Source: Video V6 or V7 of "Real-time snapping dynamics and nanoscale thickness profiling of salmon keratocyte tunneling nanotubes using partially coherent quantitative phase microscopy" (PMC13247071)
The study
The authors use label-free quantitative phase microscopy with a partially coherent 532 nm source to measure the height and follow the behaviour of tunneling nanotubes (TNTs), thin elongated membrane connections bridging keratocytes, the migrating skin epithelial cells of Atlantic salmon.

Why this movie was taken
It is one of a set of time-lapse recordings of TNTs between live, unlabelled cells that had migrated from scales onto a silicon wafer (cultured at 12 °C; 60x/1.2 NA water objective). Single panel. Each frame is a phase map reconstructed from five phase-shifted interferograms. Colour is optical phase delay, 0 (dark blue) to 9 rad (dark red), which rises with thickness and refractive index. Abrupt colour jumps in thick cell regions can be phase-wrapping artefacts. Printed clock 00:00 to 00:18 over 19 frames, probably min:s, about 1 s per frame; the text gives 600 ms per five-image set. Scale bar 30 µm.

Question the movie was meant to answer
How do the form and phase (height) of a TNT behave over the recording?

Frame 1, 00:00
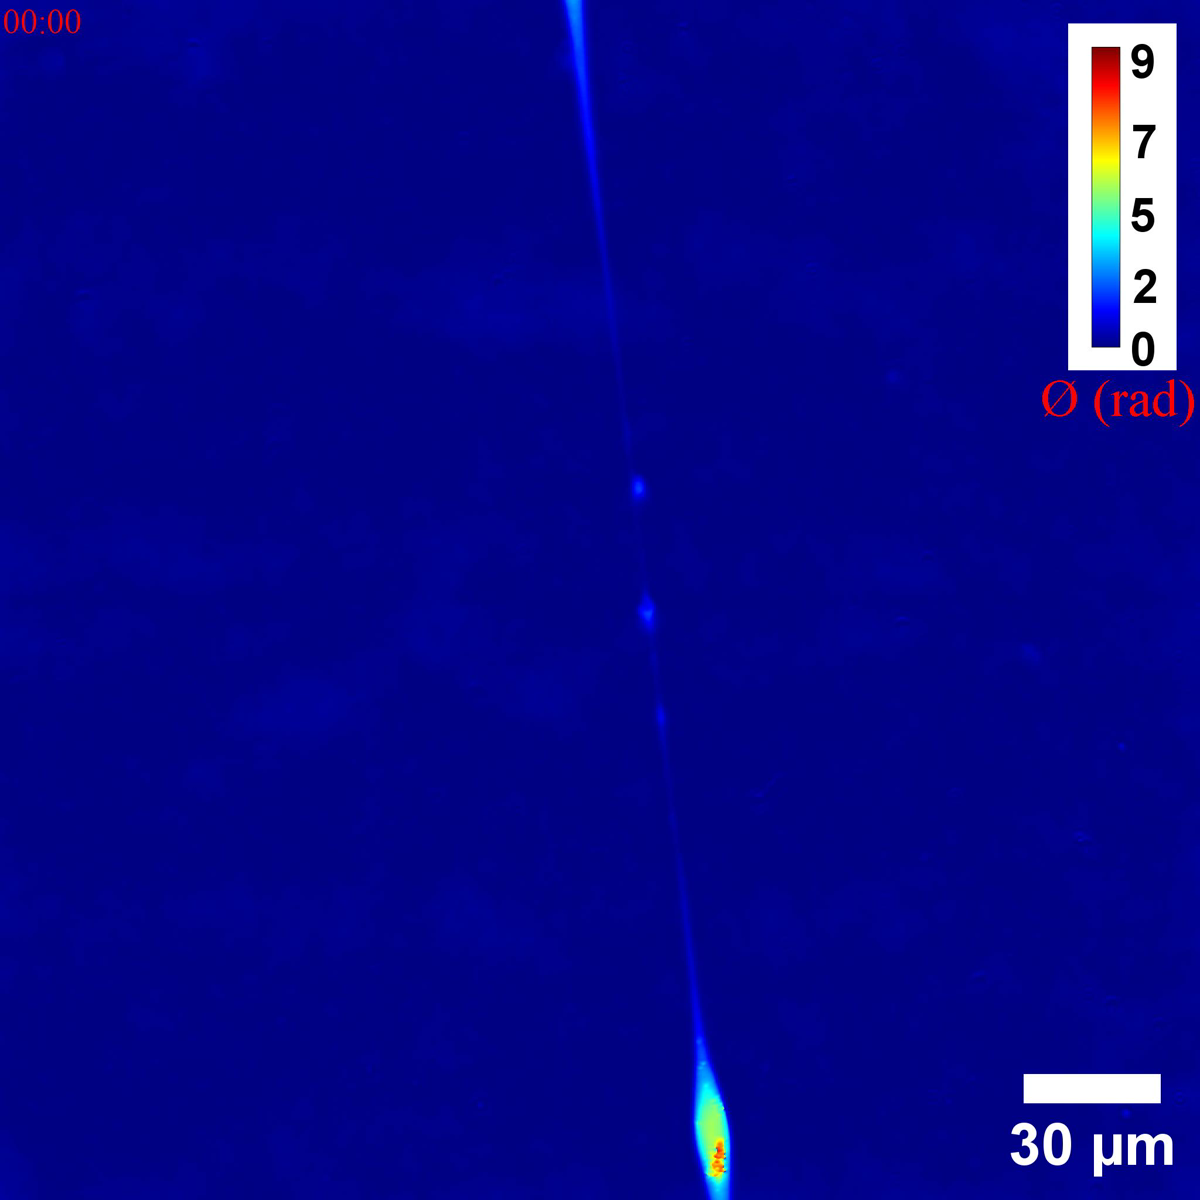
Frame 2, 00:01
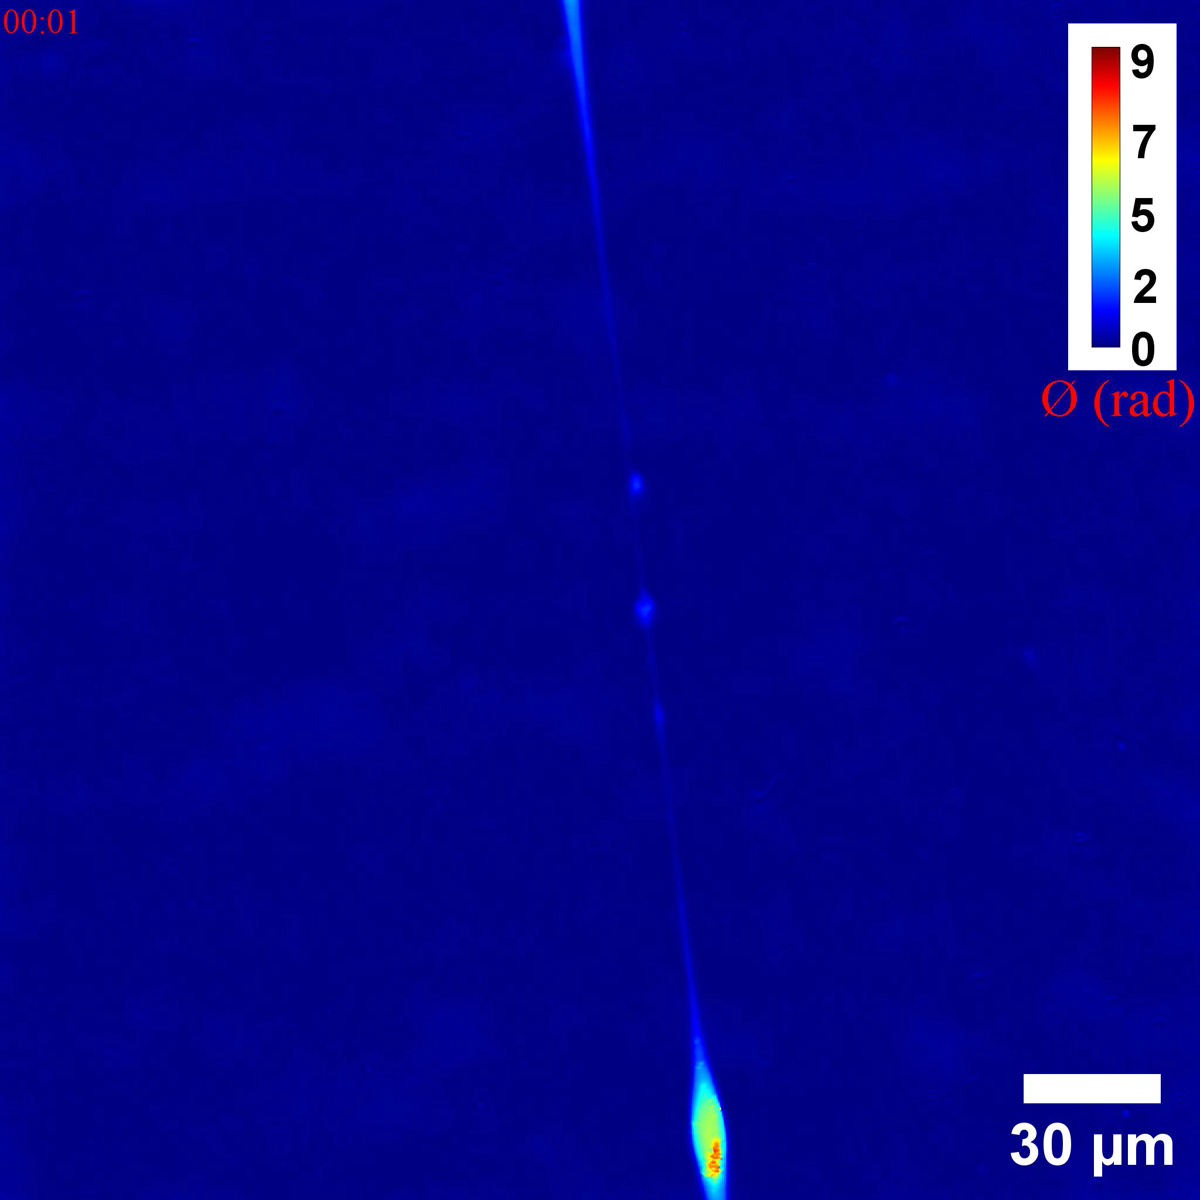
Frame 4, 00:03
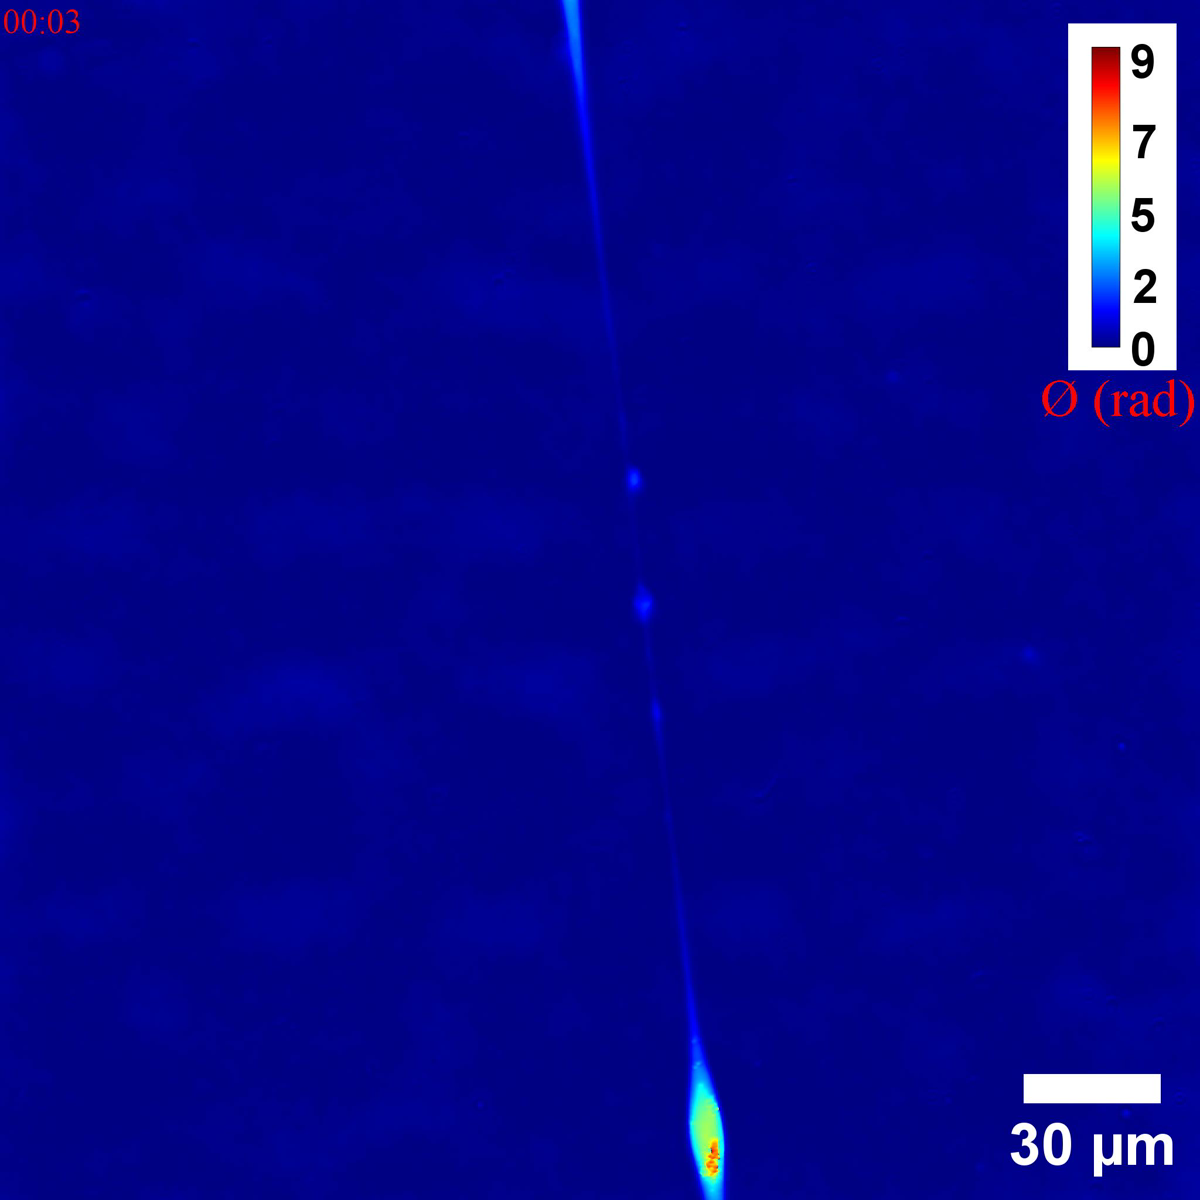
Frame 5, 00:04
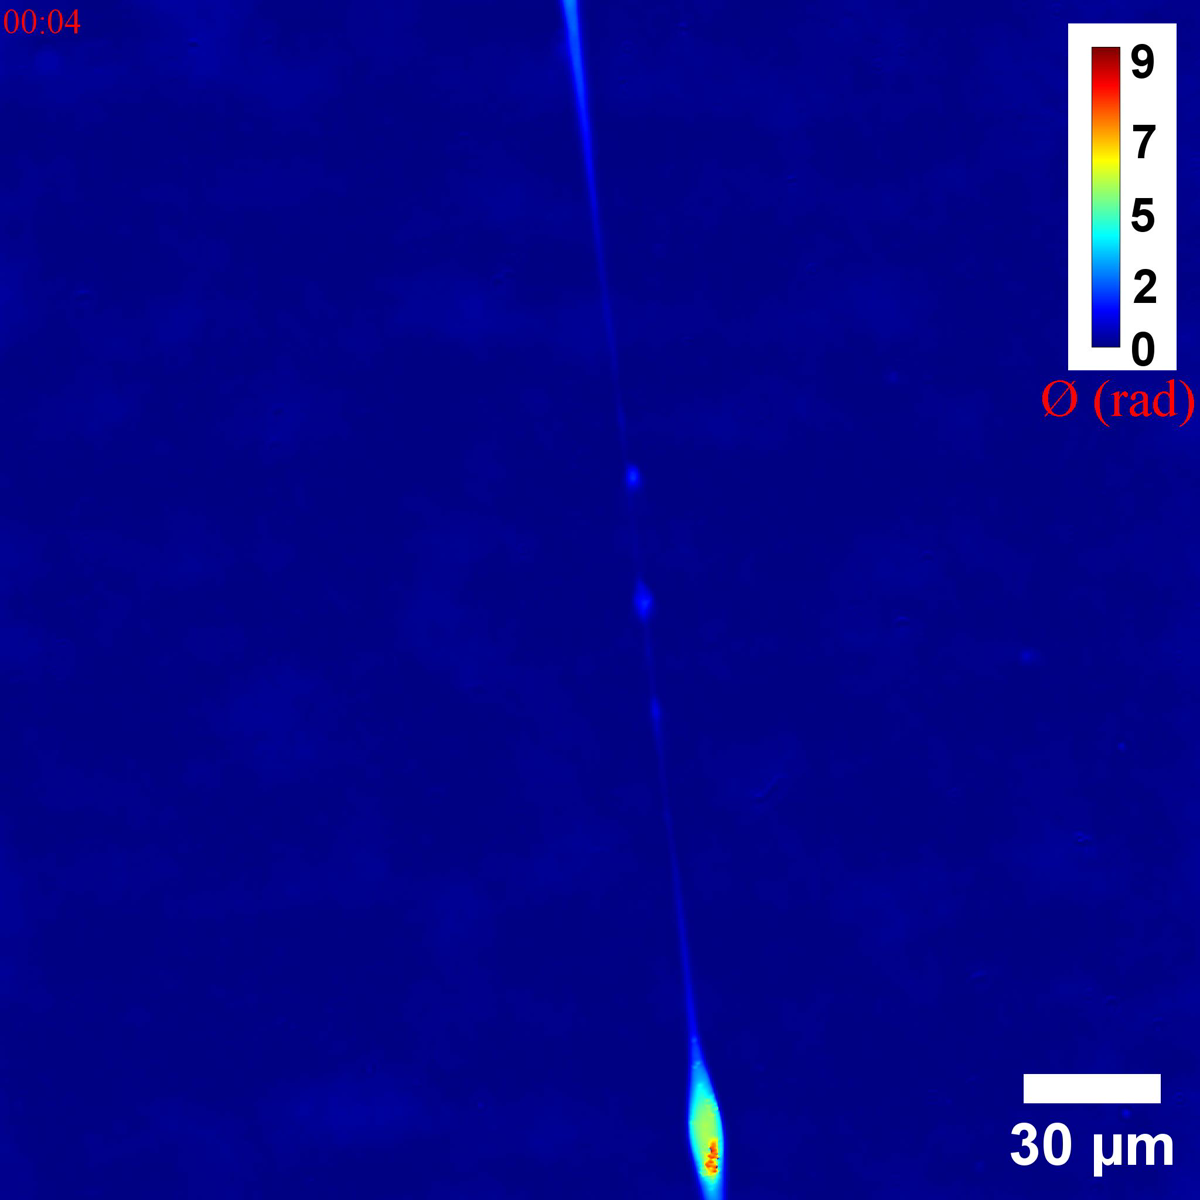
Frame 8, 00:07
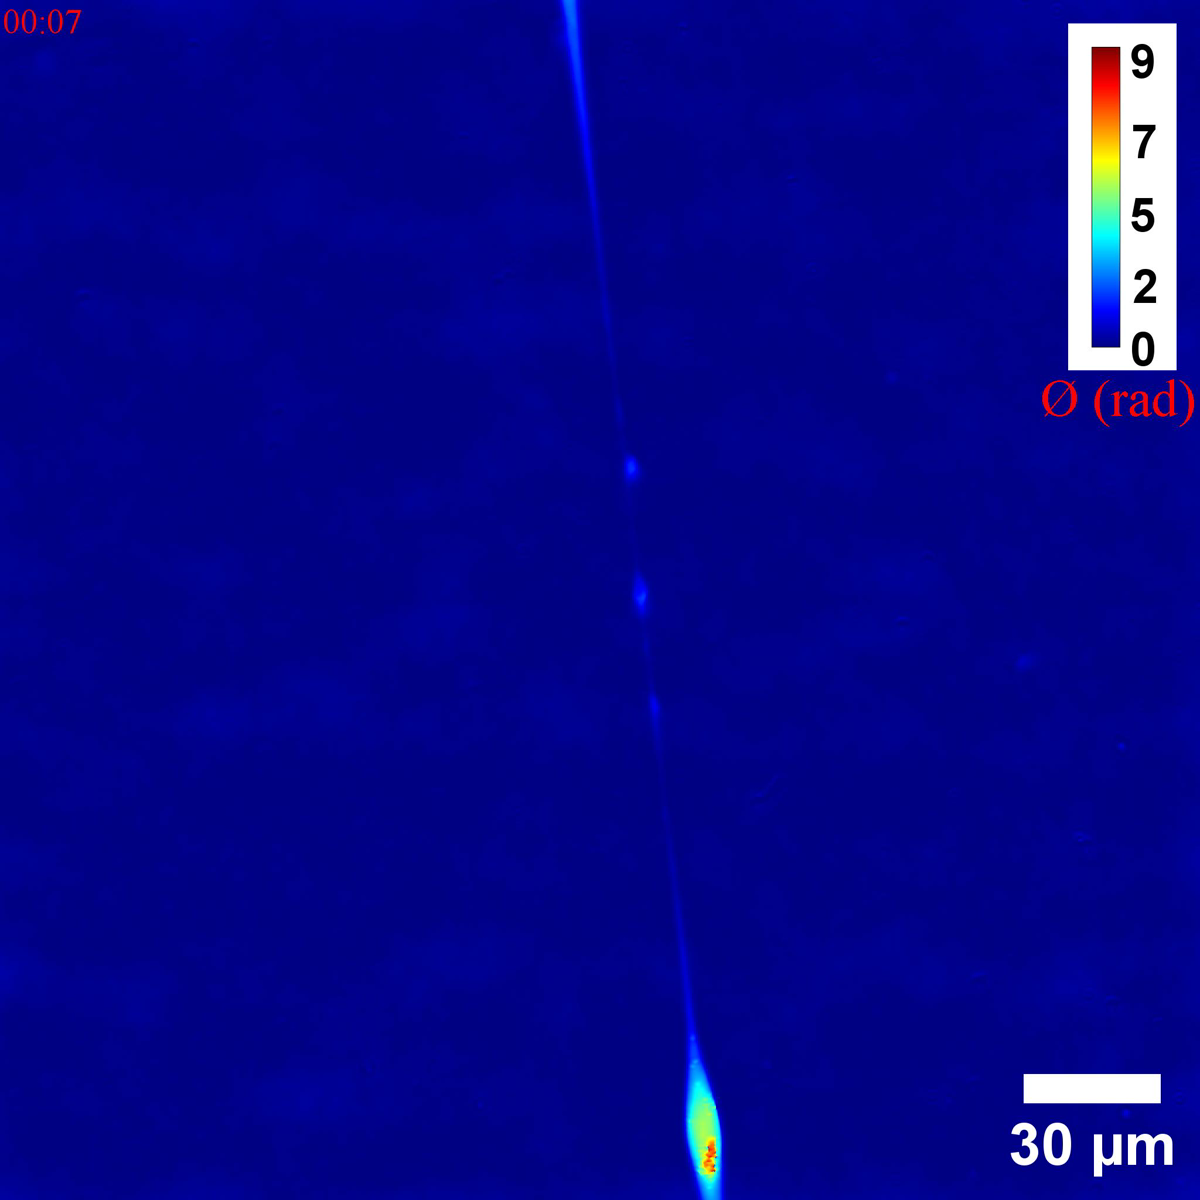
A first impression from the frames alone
Recoil far exceeds the stretch seen before the break, and the sliding shows no clear speeding-up first. From frame 1 to frame 12 the stretch from spindle to farthest swelling lengthens by only about 6 µm (about 5%), and the swellings advance at a roughly steady 0.6 µm/s. A gap of about 130 µm then opens within a second. Inference: most of the stored extension predates the recording or lies in segments out of view, and failure looks abrupt rather than a runaway thinning. A purely fluid membrane tether fed from a reservoir would be expected to lengthen at near-constant tension, so a solid-like element such as an actin core may carry load.

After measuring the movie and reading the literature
Cell bridge stretches steadily, then snaps wide open
A thin bridge between fish skin cells lengthened steadily by about 5% and then snapped within about a second, but because a tube held under constant pull would also spring back this far, the movie does not show whether the bridge has a solid core.

What carries the load in this bridge is untested: no movie has an actin label, laser cut or fast sampling. What follows is one tube and one break.

A thin bridge hung with three swellings and a spindle-shaped body crosses the field. Over frames 1-12 the distance from spindle tip to farthest swelling grows from 121.6 to 127.3 µm, 4.6%, at 0.49 µm/s. The farthest swelling moves at 0.63 µm/s, nearer ones more slowly, the spindle at about 0.1: graded stretching plus a slow slide. Drift is excluded by a fixed speck. The span does not accelerate, though the farthest swelling and the spindle do slightly, and one segment lengthens faster late at about two sigma. Thickness shows no common fall, but one segment may thin. The first reader's numbers hold; local necking is not excluded.

Two details change their meaning. Frame 13 already mixes before and after. And the spindle retreats about 35 µm by frame 14. The gap, about 120-140 µm, therefore combines tube retraction, cell retreat and faint, smeared tips. It is not a strain; total length is out of view.

The inference to a solid core does not follow. A fluid tube's pull is set by membrane tension and rigidity, with no length term, so it too should retract far after little recent stretch. A pre-strained elastic strand predicts the same.

Fast recoil after little concurrent stretch was measured in 2 of 6 movies: here and in MOESM6, whose span is 175.8 then 175.4 µm for over 20 s before the snap, after earlier lengthening from 164 µm. A tube in MOESM8 also vanishes fast, by eye. But MOESM4 and MOESM5 open slowly, 2 of 5 breaks in view, and MOESM5's remnants crumple. Recoil is therefore not one behaviour.

In MOESM6, as here, the last frame before the gap is already moving and dimmed. The height drop in the last pre-break panel of Fig. 5 may be partly this effect, an inference.

The paper already reports mostly sudden snapping and plots height (Fig. 6a). I found no length, sliding or recoil measurement; the S1 image could not be opened. Nearest outside work, on human kidney cells, shows elastic, F-actin-dependent nanotubes that tend to break above about 0.5 µm/min; this one lengthens about sixty times faster, so rupture is ordinary.

Verdict: observation confirmed, mechanism undetermined, solid-core inference unsupported, interest low.

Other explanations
1) Pre-strained actin core stores the extension (first reader). For: HEK TNTs are elastic and F-actin sets tensile strength; crumpled remnants in 1 movie (MOESM5). Against: constant-tension membrane predicts the same recoil; no actin label. About 40% that actin carries much of the load; under 10% that this movie shows it.
2) Mainly membrane tension. For: length-independent force; thin tube with swellings. Against: slow, crumpling release in MOESM5. About 35%.
3) Attached cell bodies moving apart make much of the gap. For: the spindle retreats about 35 µm by frame 14, also moves in MOESM6. Against: far faster than the 0.1 µm/s before the break, so likely passive release; about 15% as main driver, certain as contributor.
4) Imaging: mixed phase-shift frames and faint tips. Certain contributor: frame 13 here, frame 204 of MOESM6 (swelling 1.19 to 0.75 rad as the spindle moves), 17 µm of intact tube missed. Cannot explain the lasting loss to frame 19.
5) Local necking or runaway missed by about 1 s sampling, noise or the field edge: about 30%, given the late 1-2 segment rise and one thinning segment.

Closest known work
PMC13247071 (source, opened): same movies; sudden snapping by height; no strain or recoil in what I read.
PMC9551289 (opened), nearest outside paper: HEK293 TNTs are elastic (79 pN/µm), tension rises with length, tubes elongating above about 0.5 µm/min tend to break, F-actin sets tensile strength. Differs: mammalian cells, minutes scale, no rupture recoil in the sections read. Here 0.49 µm/s (about 30 µm/min), so rupture is expected.
PMC13578904 (opened in part): actin-bearing axonal tubes; empty-tube force depends on membrane tension and rigidity only. Differs: trap-pulled.
PMC8230032 (neutrophil tethers) not opened; search hit only.
Left as new: only the numbers for stretch and recoil in 1 salmon keratocyte tube, with one comparable movie.

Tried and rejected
Stage drift: rejected (0.1 px); a second drift patch held no feature. Span acceleration: none; slight acceleration of positions remains. Progressive thinning: not resolved above noise, local necking not excluded. Break site and remnant strain: not recoverable, frame 14 smeared. MOESM6 threshold gap: unusable, a 0.4 rad threshold already gives 252 px in the intact tube. MOESM5 stretch before break: the tracker sat at its search edge, so not measured; MOESM4 bead track valid only to frame 461. One script returned nothing, rerun as 37. S1 image unavailable. Searches found no direct match for TNT or keratocyte tether recoil.

